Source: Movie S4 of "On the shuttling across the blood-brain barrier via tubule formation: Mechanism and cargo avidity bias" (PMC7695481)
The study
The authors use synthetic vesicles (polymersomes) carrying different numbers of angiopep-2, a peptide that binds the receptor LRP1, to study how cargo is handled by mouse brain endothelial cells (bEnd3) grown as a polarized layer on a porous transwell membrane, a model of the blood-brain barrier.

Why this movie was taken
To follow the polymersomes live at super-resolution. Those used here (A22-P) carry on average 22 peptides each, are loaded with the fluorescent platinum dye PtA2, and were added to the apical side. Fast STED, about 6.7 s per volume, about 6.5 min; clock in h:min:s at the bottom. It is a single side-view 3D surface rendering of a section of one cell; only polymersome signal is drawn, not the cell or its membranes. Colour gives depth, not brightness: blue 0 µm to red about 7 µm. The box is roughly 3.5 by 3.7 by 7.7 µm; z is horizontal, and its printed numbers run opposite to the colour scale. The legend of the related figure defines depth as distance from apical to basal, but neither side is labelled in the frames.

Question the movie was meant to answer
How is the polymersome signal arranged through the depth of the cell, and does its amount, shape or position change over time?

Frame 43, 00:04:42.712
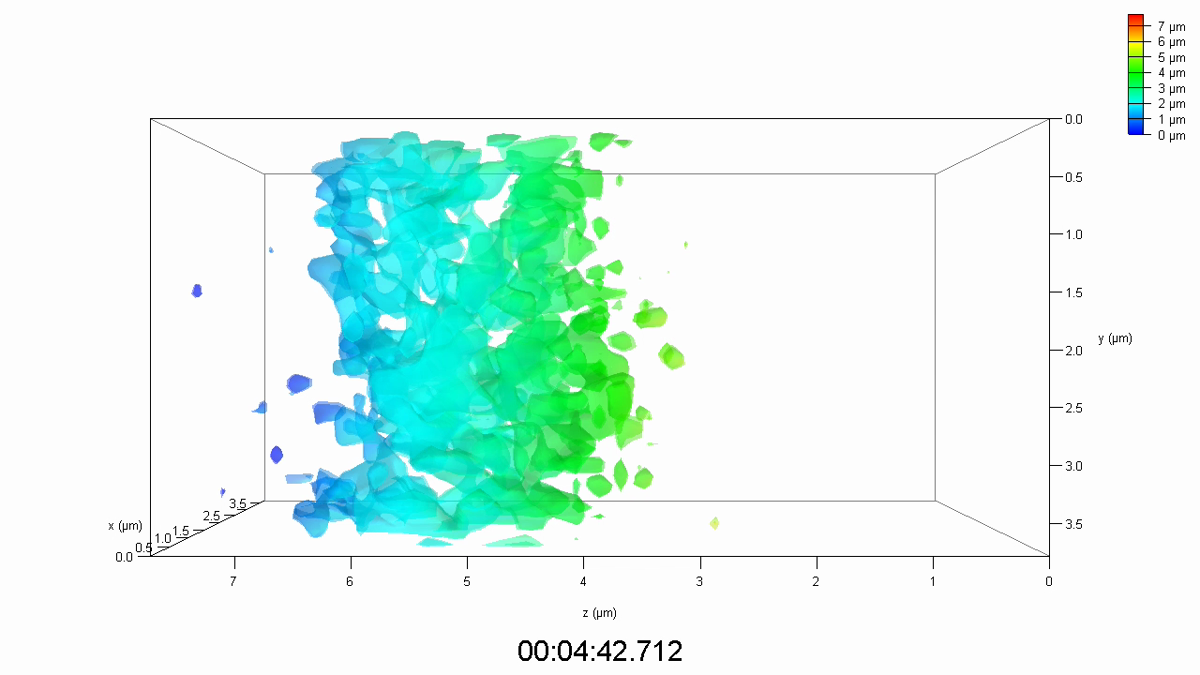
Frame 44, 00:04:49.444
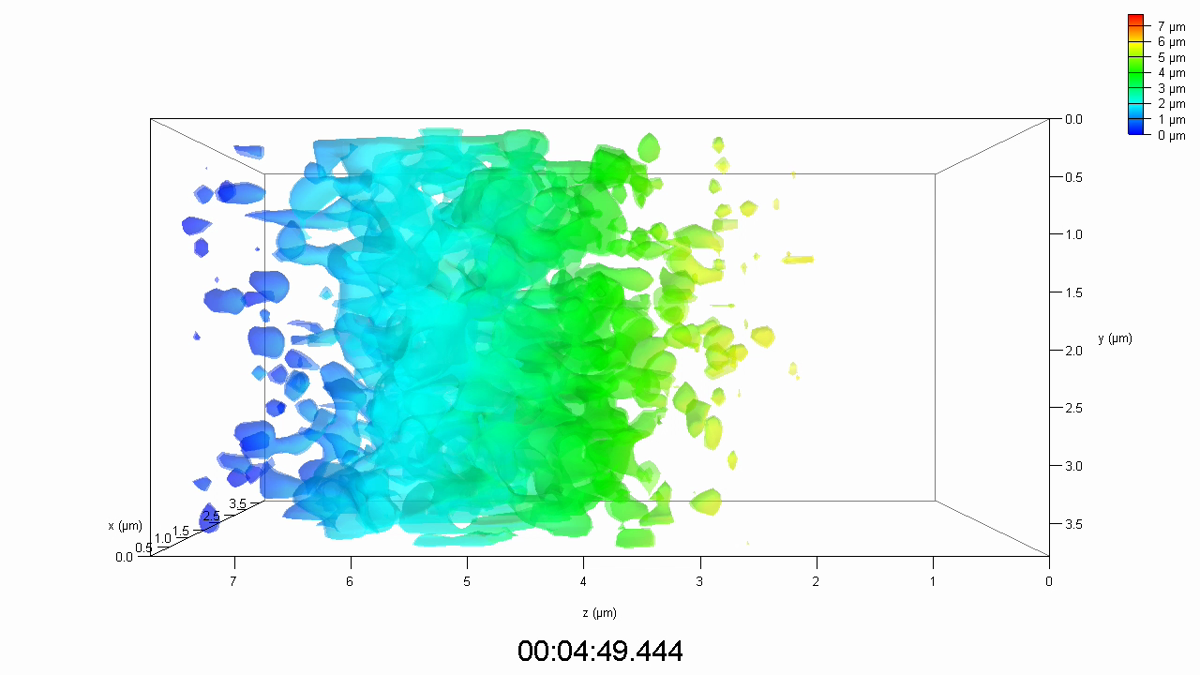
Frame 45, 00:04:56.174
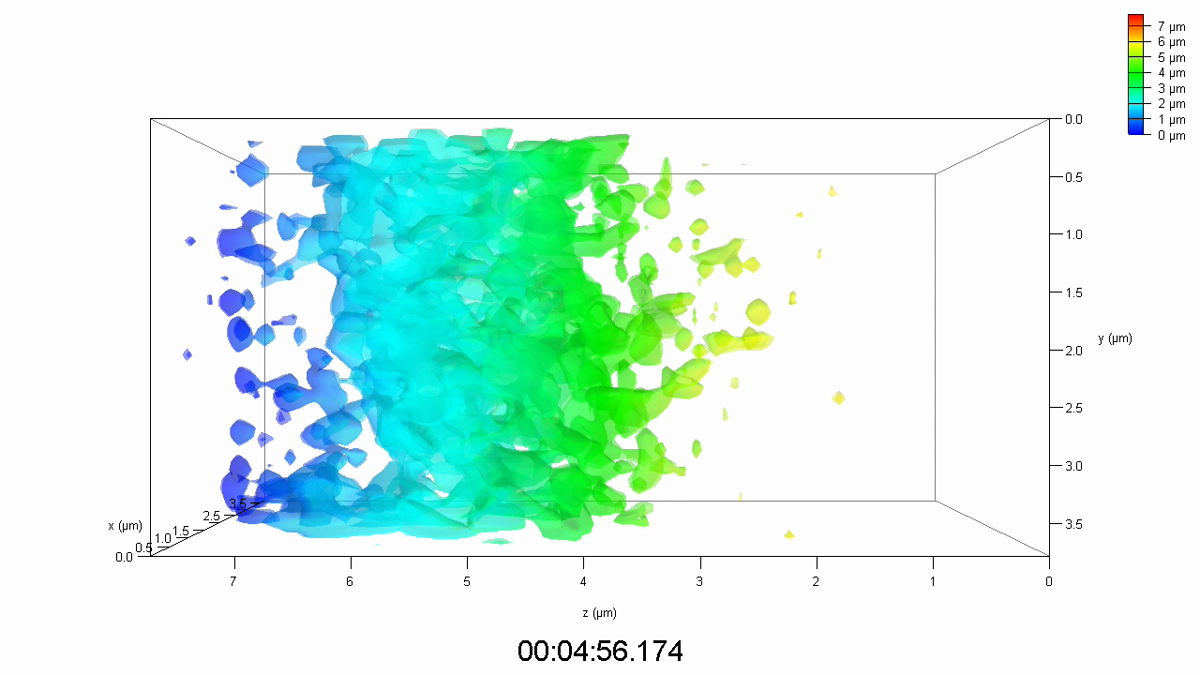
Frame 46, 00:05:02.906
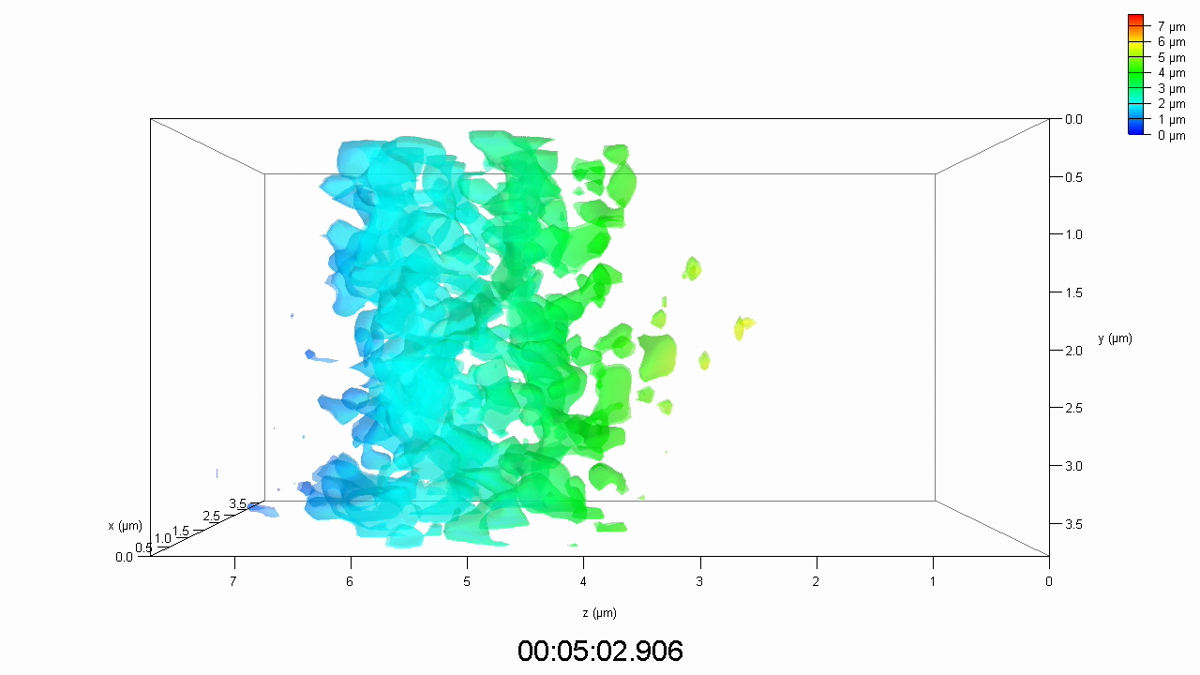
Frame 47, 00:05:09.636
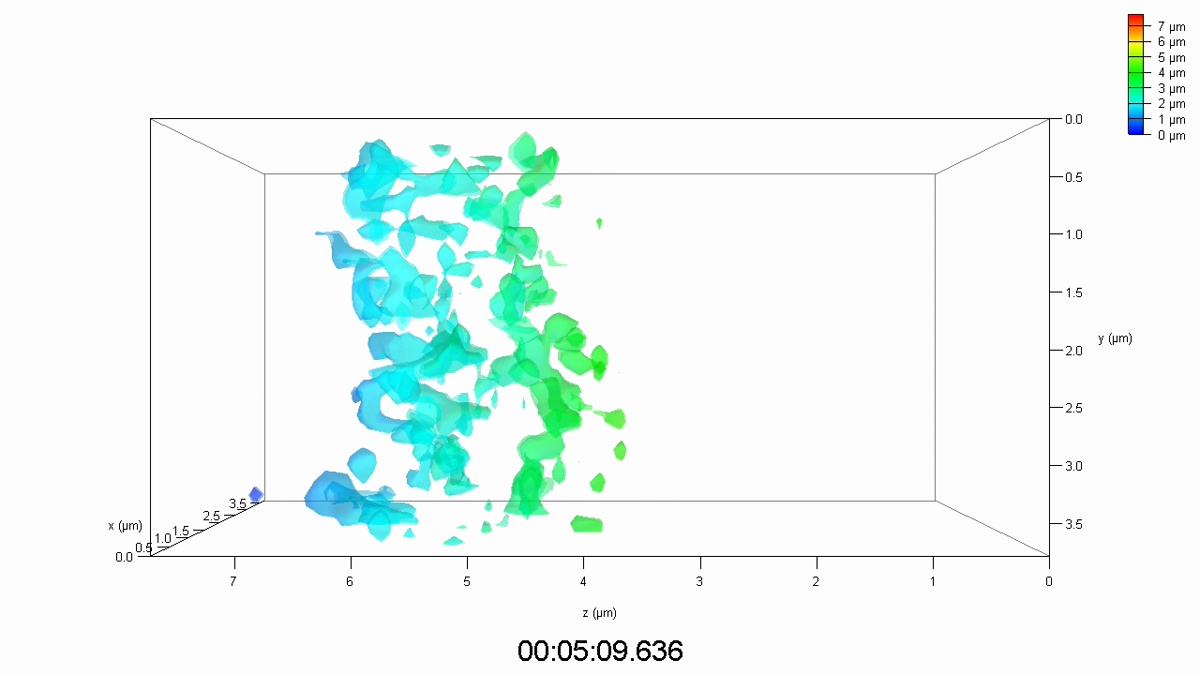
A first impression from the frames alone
Outlying bodies line up as possible extra sheets, with a spacing like that of the two main layers. Seen: when drawn signal peaks, the outer shallow bodies do not simply thin out with distance. At 4:56 they form a row of compact pieces near 0.7 µm depth, partly separated from the main mass; looser deep bodies lie around 5 µm. With main layers near 2.0 and 3.2 µm, the shallow row repeats a spacing of roughly 1.2 µm. Inference: this could be cargo on a separate membrane or just outside the cell. Nearly regular sheets are also what axial side lobes, deconvolution ringing or uneven z-slices could produce, which would challenge the biological reading of the two main layers. The notes treat these bodies only as dim cargo at the edges.

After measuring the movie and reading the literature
Outer cargo "row" is not a third sheet
In the three brightest of 60 volumes small outlying bodies appear beyond both main layers of cargo, but locating them in three dimensions gives no convincing third sheet and no repeated spacing; the row seen in one volume lies mostly one optical slice from the end of the image stack.

The tests that would settle this (raw intensity against depth, bead controls, a membrane label) cannot be run on a thresholded rendering. What follows concerns one cell section and 60 volumes.

The movie draws cargo in a brain endothelial cell as two layers. The first reader saw outlying bodies lined up beyond the shallow layer at 4:49 and 4:56, apparently at the layers' own spacing, and asked whether these were extra sheets or an optical artefact.

The bodies are really in the rendering and appear in the face-on Movie S5 too. Both margins fill strongly in the three volumes with the largest drawn area (frames 44, 1, 45), and outer area follows core area (Spearman 0.77 shallow, 0.74 deep). A fixed threshold on a rising signal would do this (inference), but not all of it: several volumes expand on one side only, and shallow and deep areas correlate at just 0.45.

The spacing does not hold in frame 45, the one volume with a distinct row. The view is in perspective, so front-axis depths mislead. Matching Movie S4 to S5 puts 11 of the 12 shallowest bodies at 0.18-0.34 µm, rather than near 0.7. The main layers lie at about 2.0 and 3.3 µm (17 sparse volumes): their spacing is 1.2-1.3 µm, while the row is about 1.75 µm from the upper layer. Against this, S5 colours of such bodies read near 0.7 µm, probably mixed with what lies behind.

No third sheet is demonstrated. Counts per slice are 9,4,5,6,4,4 in frame 45 and 6,6,9,3,3,6 in frame 44. Frame 44's fullest slice, 0.64 µm, is near the predicted repeat but unremarkable (P=0.48), and the two volumes disagree. Frame 45's slice-1 excess is borderline (P=0.07); pooled over three volumes P=0.31. Power is unknown and bodies near the core are undercounted, though the method does find the trough between the main layers.

Slice sampling contributes alignment: body-views across the movie cluster, partially, on planes 0.214 µm apart, matching the stated 0.2 µm interval. Nine of the 12 shallowest frame-45 bodies are nearest the second plane of the stack. Deconvolution was used and border ringing is a documented risk, untested here. Published side-lobe shadows lie about 0.8 µm away, which does not fit.

Fig. 6B shows similar outlying bodies and calls them single particles. Whether they are particles or noise remains open. The two main layers are about six slices apart, so slice sampling alone does not explain them. The finding scores low.

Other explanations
The first two concern what the bodies are and can coexist with the main explanation.
1) Real free or bound particles without sheet order, the paper's reading (Fig. 6B arrows): about 50% for at least some. Against: no membrane label, no clear persistence (44 to 45 P=0.07 shallow, 0.60 deep).
2) Noise or deconvolution/stack-edge artefact for most bodies: about 45%. For: Huygens deconvolution, SNR 30, 10 iterations; position near the stack end; ringing and ghosting at borders are documented. Against: untested without raw data; one-sided margins; deep bodies in frames 44-45 are far from the deep end.
Alternatives to the main explanation:
3) A real third sheet, evenly spaced or not: about 5%. For: frame-45 excess, frame-44 fullest slice at 0.64 µm. Against: the two volumes disagree on depth; no significant peak.
4) Axial side-lobe copies: about 5%. z-STED shadows lie about 0.8 µm from a membrane, against a gap of about 1.75 µm here, with no deep partner row. Body-by-body copying was not tested; Methods do not state a z-depletion pattern.
5) Uneven z-slices: about 3%; body depths fit one even comb.
The rest (about 12%) is left open: slow axial drift of the pattern, since deep-only margins occur early and shallow-only ones late, or causes not considered.

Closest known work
Nearest: PMC7695481 (opened, passages and figures): the source of these data; marks outlying bodies as single particles and states the 0.2 µm interval. Not in it: a test of row or spacing. What is left as new is only this negative measurement.
PMC7231928 (opened, passages): z-STED side lobes give dim shadow images about 800 nm above and below a membrane; same kind of risk, distance does not match.
PMC6068180 (opened, passages): deconvolution of low-photon stacks can amplify noise and give ringing and border ghosting; same class of risk, evaluated mainly on widefield-type stacks.
PMC5553083 (opened, passages): Huygens on very weak confocal signals at SNR settings 1-7 erased real structures; relevant software, different effect.
PMC8882007 (opened, passages): syndapin-2 and amyloid-beta in brain endothelial cells; tubules at apical and basal membranes, no extra sheets in passages read.

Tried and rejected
Colour-only depth histograms: peaks pile up at pure hues (cyan near 1.95, yellow near 5.7 µm), and S5 colours of thin bodies are probably mixed with what lies behind them (inference). Front-axis depths: perspective error. First simulated null gave an outer peak in 100% of runs because of an added uniform pedestal; not used. Second, decaying null gave the frame-45 slice-1 excess in 0-5% of runs; taken literally this is against a smooth tail, but its counts fall toward the stack end and exceed the data, so it is not a calibrated test either way. x and y comb controls: highest at 0.67-0.69 µm, a broad-distribution effect, but also 9.4 and 13.8 below 0.3 µm, above the z null of 6.8 though far below 174.5. Not tested: side-lobe copying of individual bodies, power of the slice-count test, axial drift.

